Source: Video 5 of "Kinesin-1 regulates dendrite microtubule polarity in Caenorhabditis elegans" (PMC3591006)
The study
The authors examine how microtubules are organised in the axon and dendrite of bipolar neurons in living C. elegans, and test what the motor protein UNC-116 (the worm kinesin-1 heavy chain) does in it. They compare wild-type worms with unc-116 mutants.

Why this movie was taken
It is one of a set of time-lapse movies of EBP-2::GFP in wild-type and mutant neurites. EBP-2 (worm EB1) binds transiently to growing microtubule plus-ends, so moving puncta ("comets") report growing ends and their direction. Here the dendrite of the DA9 motor neuron is filmed in an unc-116(e2310) mutant, a viable partial loss-of-function allele. The cell body is to the left. L4 worms were anaesthetised with levamisole on agarose pads and imaged with a 63x objective. Single panel, grey scale; contrast looks inverted (signal dark on a light background). The methods give 8 frames per second for 25 s, matching the 200 frames; displayed at 10x speed. No clock or scale bar. The dark round objects above the neurite are not identified in the paper.

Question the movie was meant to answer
Do EBP-2::GFP puncta move in the dendrite of this mutant, and if so how often and in which direction relative to the cell body?

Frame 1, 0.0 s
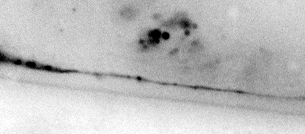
The dendrite of a DA9 motor neuron runs away from its cell body as a single thin process, filled with EBP-2::GFP. Inside such a process, overlapping microtubules act as tracks for motors, and their polarity helps determine which cargo goes where. EBP-2 is recruited from the cytosol to the tip of a growing microtubule and lost behind it, so a growing plus-end should appear as a moving comet. In wild-type worm dendrites, most microtubules point their plus-ends toward the cell body, whereas axons have them pointing outward. This animal has reduced UNC-116, the kinesin-1 motor subunit, so comet direction will test whether the motor is needed for the dendritic arrangement: comets heading home would mean polarity is preserved, outward ones that it is altered.

At the start the dendrite is continuous. EBP-2 is densest near the cell body, where the process is thick and carries several large accumulations, and falls to a thin shaft farther out with one prominent punctum and a few weaker ones. The weak shaft signal between them is probably mostly unbound EBP-2. A single frame cannot separate growing ends from stationary clusters, so polarity is still unknown. The round bodies outside the neurite are probably autofluorescent gut granules, not microtubule tips.

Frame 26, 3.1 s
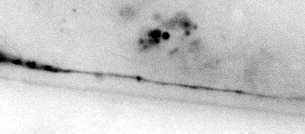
Microtubules in this mutant dendrite appear to be growing away from the cell body. Two faint EBP-2 puncta support this: one just on the cell-body side of the prominent punctum creeps outward for about 1.5 s, then can no longer be told apart near it. Another, well beyond it, advances steadily the same way through the whole interval and by 3.1 s has almost reached the distal punctum. A third, more diffuse spot on the taper edges outward in the first second or so. Steady progress in one direction fits EBP-2 exchanging at a polymerising plus-end, rather than diffusing unbound protein. No punctum clearly travels toward the cell body, so these growing ends run opposite to the usual dendritic arrangement, suggesting that reduced kinesin-1 alters polarity. A few weak tracks are still a small sample.

The prominent punctum, the distal and outermost puncta beyond it and the large proximal accumulations stay in place. They are therefore probably stable EBP-2 clusters or local swellings, although the dense proximal signal could hide comets.

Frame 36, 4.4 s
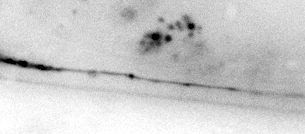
The worm's body moves in this interval, carrying the whole dendrite a short way toward its cell body side, while one microtubule end goes on growing outward inside it. Until about 3.8 s the process is nearly still. Then the proximal accumulations, the prominent punctum and the distal puncta all shift together, faster toward 4.4 s, with their spacing nearly unchanged. Growing plus-ends would advance independently of these landmarks, so the shift is not a burst of comets heading home. The presumed gut granules slip slightly the opposite way and change focus, suggesting that tissues slide or roll past each other, probably through a weak muscle or gut movement that levamisole did not stop.

Relative to the landmarks, the outer EBP-2 comet closes its last gap and merges with the distal punctum at about 4 s, as that punctum becomes brighter and more compact. A focus change could add to the brightening, but not to the comet's approach. A weaker spot also edges up to the prominent punctum from its cell-body side. Outward growth is therefore visible during the tissue movement, and the shared spacing supports the larger spots being stable clusters or swellings.

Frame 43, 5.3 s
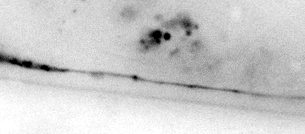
The worm's body relaxes back: the dendrite, pulled toward its cell-body side in the last interval, now slides outward again. The proximal accumulations, the prominent punctum and the two distal puncta stay put until about 4.5 s, shift together until about 5.0 s, then nearly stop after recovering only about half of the earlier displacement. Their spacing barely changes, so this outward displacement is carried by the tissue and is not plus-end growth. A brief shift with partial return fits a small muscle or gut contraction followed by elastic recoil, though the cause is not visible. The presumed gut granules hardly follow the dendrite, and some sharpen while others blur, so the gut is probably moving in depth independently of the nerve.

Relative to the landmarks, faint EBP-2 signal edges outward along the thin shaft between the taper and the prominent punctum. It probably marks another plus-end growing away from the cell body, although tissue movement and weak signal make this track less secure than the earlier outer one. EBP-2 at the distal punctum spreads slightly outward, which could be the merged comet continuing through it or only a focus change.

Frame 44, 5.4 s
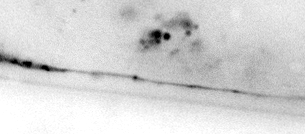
The dendrite has almost come to rest after its recoil. The proximal EBP-2 accumulations, the prominent punctum and the two distal puncta keep their positions and spacing over this single frame step. No EBP-2 spot advances in either direction, but this says little about microtubule growth. In other worm neurons, growing plus-ends typically move at roughly a tenth to a few tenths of a micrometre per second, so a comet would cover only a few hundredths of a micrometre here, too little to resolve.

The whole field lightens in this one step, empty background as well as presumed gut granules and dendrite. That is a change in display or exposure, not loss of EBP-2 from microtubule ends or a focus shift, and brightness before and after it should not be compared directly. The polarity evidence is unchanged, but with the dendrite nearly still, slow comets should be easier to follow.

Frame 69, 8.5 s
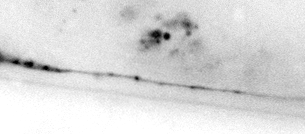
A microtubule end on the thin shaft before the prominent punctum is now growing clearly away from the cell body, strengthening the case for altered polarity. Its EBP-2 comet stands out as a compact spot from about 6.2 s and advances steadily to 8.5 s, while the prominent punctum and a fainter fixed patch behind it stay nearly still, so tissue motion cannot explain its progress. It lies in line with the faint signal seen edging outward there during the recoil, so it is probably the same end, now brighter because EBP-2 is recruited more strongly or because it is in better focus.

Nearer the cell body, the outermost large accumulation is first elongated outward, then becomes more compact, while a weaker spot gathers on the taper beyond it at about 6.5 to 7 s. The spot holds its place until about 8 s and then begins to edge outward. This may be a paused end resuming growth, although EBP-2 redistribution remains possible. No punctum clearly heads home. The stable landmarks together creep slightly outward, mostly early in the interval, past nearly stationary presumed gut granules, as the last of the recoil.

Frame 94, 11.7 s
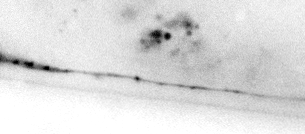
Several microtubule ends in this mutant dendrite continue to grow away from the cell body, supporting the reversed polarity inferred earlier. The weak EBP-2 spot that gathered beyond the outermost proximal accumulation advances along the taper until about 10.6 s, while that accumulation and the prominent punctum barely move. This sustained separation favours a growing plus-end over a brief EBP-2 redistribution. The spot approaching the prominent punctum also moves outward until about 10.5 s, then spreads and fades into the shaft. Its end may have paused or begun shrinking, or left focus.

Beyond the prominent punctum, another faint spot becomes recognisable at about 9.7 s and creeps outward toward the distal punctum, between two puncta that hold their places. It probably marks an end that has started or resumed growing, so outward growth is not confined to the region near the cell body. Past the distal punctum a short-lived spot appears at about 9.8 s, edges outward and is gone by about 11.3 s. A fainter one appears nearer the outermost punctum from about 10.8 s. These brief appearances fit short growth episodes, though travel is too small for a secure direction. No spot clearly heads home, and the tissue is now almost still.

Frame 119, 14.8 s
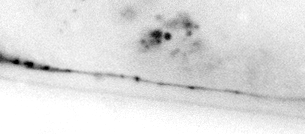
Growing ends now follow one another outward through this dendrite, including one from the thick region nearest the cell body. From about 12.2 s an EBP-2 comet runs outward along the thick proximal dendrite and reaches the inner proximal accumulation at about 14 s. Plus-ends therefore enter these accumulations from the cell-body side, as expected for microtubules with their plus-ends pointing out, and the dense signal does hide moving comets.

On the taper, the earlier comet weakens but can be followed faintly onto the thin shaft until about 14.3 s. From about 13.5 s a second, stronger spot advances well behind it, so this is another end and not the first one resuming. A faint spot becomes recognisable just on the cell-body side of the prominent punctum at about 14.3 s, just ahead of where the earlier shaft comet had stalled, so that end may have resumed growth.

Farther out, the faint comet keeps going and merges with the distal punctum at about 14 s. That punctum then brightens on its cell-body side, which is the arriving comet and not EBP-2 moving inward. The small spot near the outermost punctum edges outward until about 13.2 s before fading. The stable landmarks barely move, so outward growth remains better supported.

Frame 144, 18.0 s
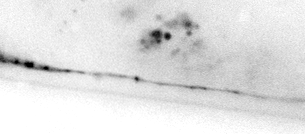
Microtubule ends keep growing away from the cell body in several parts of this mutant dendrite, now with clearer tracks. The EBP-2 comet on the taper advances onto the thin shaft, while a second becomes visible behind it at about 15.7 s and follows. Both move past nearly fixed landmarks, so at least two ends are growing outward in succession, probably on different microtubules.

Farther out, the distal punctum brightens sharply to a peak at about 15.1 s and falls back by about 17 s, while a comet separates from its far side at about 15.8 s and moves on. Arrival, brightening and exit follow in order, so the same end probably grew straight through, and the punctum is not a barrier to growth. The proximal comet does likewise: the inner accumulation brightens, EBP-2 bridges the gap to the next accumulation from about 15.7 to 17 s with its front advancing outward, and the inner one then dims. An end passing from one accumulation to the next explains this better than simple redistribution. From about 17 s another comet starts along the thick dendrite behind it.

Just before the prominent punctum, the weak spot fades by about 16.2 s and another appears near the same place at about 17.3 s, fitting an end that pauses and restarts. No comet clearly heads home.

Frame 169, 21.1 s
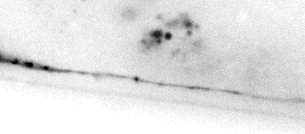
Several ends continue outward while others stop, so growth in this dendrite looks dynamic at each microtubule but keeps one direction overall. The EBP-2 comet following along the taper edges outward until about 19.5 s, then stalls and fades into the shaft. The comet ahead of it continues to about 19.3 s before weakening. Because EBP-2 leaves an end that stops polymerising, these losses suggest pausing or shrinkage, though a slight focus change could contribute. A third spot becomes visible between their last positions at about 20 s and moves outward, probably a separate end or one that has resumed growth.

Nearer the cell body, EBP-2 protrudes briefly from the outer side of the middle proximal accumulation at about 18 to 19.3 s, where the comet that crossed into it would be expected to leave. A second comet runs along the thick dendrite and reaches the inner accumulation at about 20 s, and that accumulation brightens again by 21.1 s. Its dimming and refilling therefore probably reflect ends passing through. EBP-2 also spreads outward from the outermost accumulation from about 20.1 s, without a secure track.

The comet past the distal punctum slows, then forms the leading end of a streak that reaches farther outward from about 20 s. The spot before the prominent punctum fades with little further travel. No comet clearly heads home.

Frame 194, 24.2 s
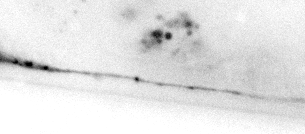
Microtubule growth away from the cell body continues along both the outer and inner parts of this mutant dendrite. The EBP-2 comet that left the distal punctum is the faint leading end of the streak and moves farther outward until about 23.5 s, then weakens. The punctum itself stays in place. This widening gap fits a growing end moving past a stationary cluster, with the later loss of EBP-2 suggesting slowing, pausing or shrinkage. From about 23.8 s the punctum begins to brighten again, although no comet was seen approaching it.

On the thin shaft beyond the taper, the most recent comet creeps outward, slower and more diffuse after about 22 s. EBP-2 spread beyond the outermost accumulation blends into the shaft at about 22.6 s and is too diffuse for a secure track.

The inner proximal accumulation, bright since the second comet arrived, starts to dim as EBP-2 again fills the gap to the middle accumulation from about 23 s. The same order was seen with the first comet, so a second end is probably growing through. The accumulations thus seem to be places that growing ends cross, on top of a persistent store of EBP-2.

No comet clearly heads home. Near the end of the recording, the visible tracks still favour plus-end-out polarity, consistent with a kinesin-1 requirement, though this single mutant neuron cannot prove it.

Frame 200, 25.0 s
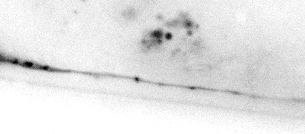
EBP-2 is still arriving at microtubule ends in these last 0.8 s. The distal punctum brightens by roughly a third and its peak edges slightly outward, while the prominent and outermost puncta do not brighten, so this is local and not a change in the whole image. The punctum brightened in the same way when a comet reached it earlier, but here no comet was seen approaching, so an end may be starting or resuming growth at the punctum. The gap between the inner and middle proximal accumulations stays filled, in keeping with the second end still crossing it, and the diffuse comet on the thin shaft advances only slightly. The interval is too short to follow any of them far.

Over the whole recording, the tracks that could be followed ran away from the cell body and none clearly ran toward it, although crowded signal could hide inward comets. This favours plus-end-out microtubules in the mutant dendrite. One proposed explanation is that kinesin-1 normally slides wrongly oriented microtubules out of the dendrite, so reduced UNC-116 would let them persist. Another comes from the growing dendrite of the PVD neuron, where UNC-116 carries endosomes bearing microtubule-nucleating complexes toward the tip, and misplacing them reverses polarity (PMC7375809). The movie shows growing ends, not sliding or nucleation sites, and cannot choose between these.

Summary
In the DA9 dendrite, EBP-2 gathers at polymerising microtubule plus-ends and leaves when growth stops, so a moving comet reports microtubule direction. In this animal with reduced UNC-116, comets moved away from the cell body along the whole visible dendrite. One approached the prominent punctum in the first 1.5 s and another ran to the distal punctum by about 4 s. One grew along the shaft until 10.5 s, clearest from 6.2 s, and a series left the taper between 8 and 24 s. From 9.7 s a comet ran to the distal punctum, which brightened at 15.1 s; one left its far side at 15.8 s and reached its farthest point at about 23.5 s. Two comets came from the cell-body side, at 12.2 and 17 s, and appeared to cross the inner proximal accumulations. Comets faded and sometimes reappeared, so ends probably alternate between growth and pausing or shrinkage. Between 3.8 and 5.0 s the body pulled the whole dendrite toward the cell body and about half-way back; spacing between landmarks hardly changed, so this was not growth. The whole field lightened at 5.4 s, a display or exposure change. The distal punctum brightened again in the last second.

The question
Largely answered for this neuron. EBP-2 puncta do move in this mutant dendrite, and every track I could follow went away from the cell body. I count roughly a dozen episodes in 25 s, an approximate figure because a fading comet may be counted twice. The best evidence is the run to the distal punctum at 0–4 s, the shaft at 6.2–10.5 s, the taper at 13.5–19.5 s, and the path to and past the distal punctum at 9.7–23.5 s. No comet clearly headed home, but crowded proximal signal could hide some. In the paper's matching wild-type DA9 dendrite movie, the net direction is the reverse, with a clear comet travelling toward the cell body, whereas the same mutant's axon shows outward comets. Together they suggest that kinesin-1 is needed for the usual dendritic polarity, although one neuron of each kind cannot establish that.

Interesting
1. EBP-2 stays concentrated at fixed sites, and a comet seems to have grown through one of them: it arrived at the distal punctum, the punctum brightened, and a comet left the other side. In the last second it brightened with no visible arrival, so growth may also restart there. The sites may be swellings, bundled ends or nucleation points. A membrane marker, photobleaching recovery and a γ-tubulin or minus-end marker would separate these options.

2. Two comets entered from the cell-body side and the inner accumulation filled and emptied as each passed. At least some growing ends therefore come from nearer the cell body. I am fairly sure of the tracks up to the accumulations and less sure of their path through them. Tracking comets after laser-cutting the dendrite near the cell body would test whether others start locally.

3. The dendrite slid past the presumed gut granules at 3.8–5.0 s without visible buckling, while one comet completed its run to the distal punctum and others were followed afterward. Its microtubules may tolerate small displacements. The sliding is clear, but the effect on growth is untested. Controlled stretching while measuring comet speed and frequency would test it.

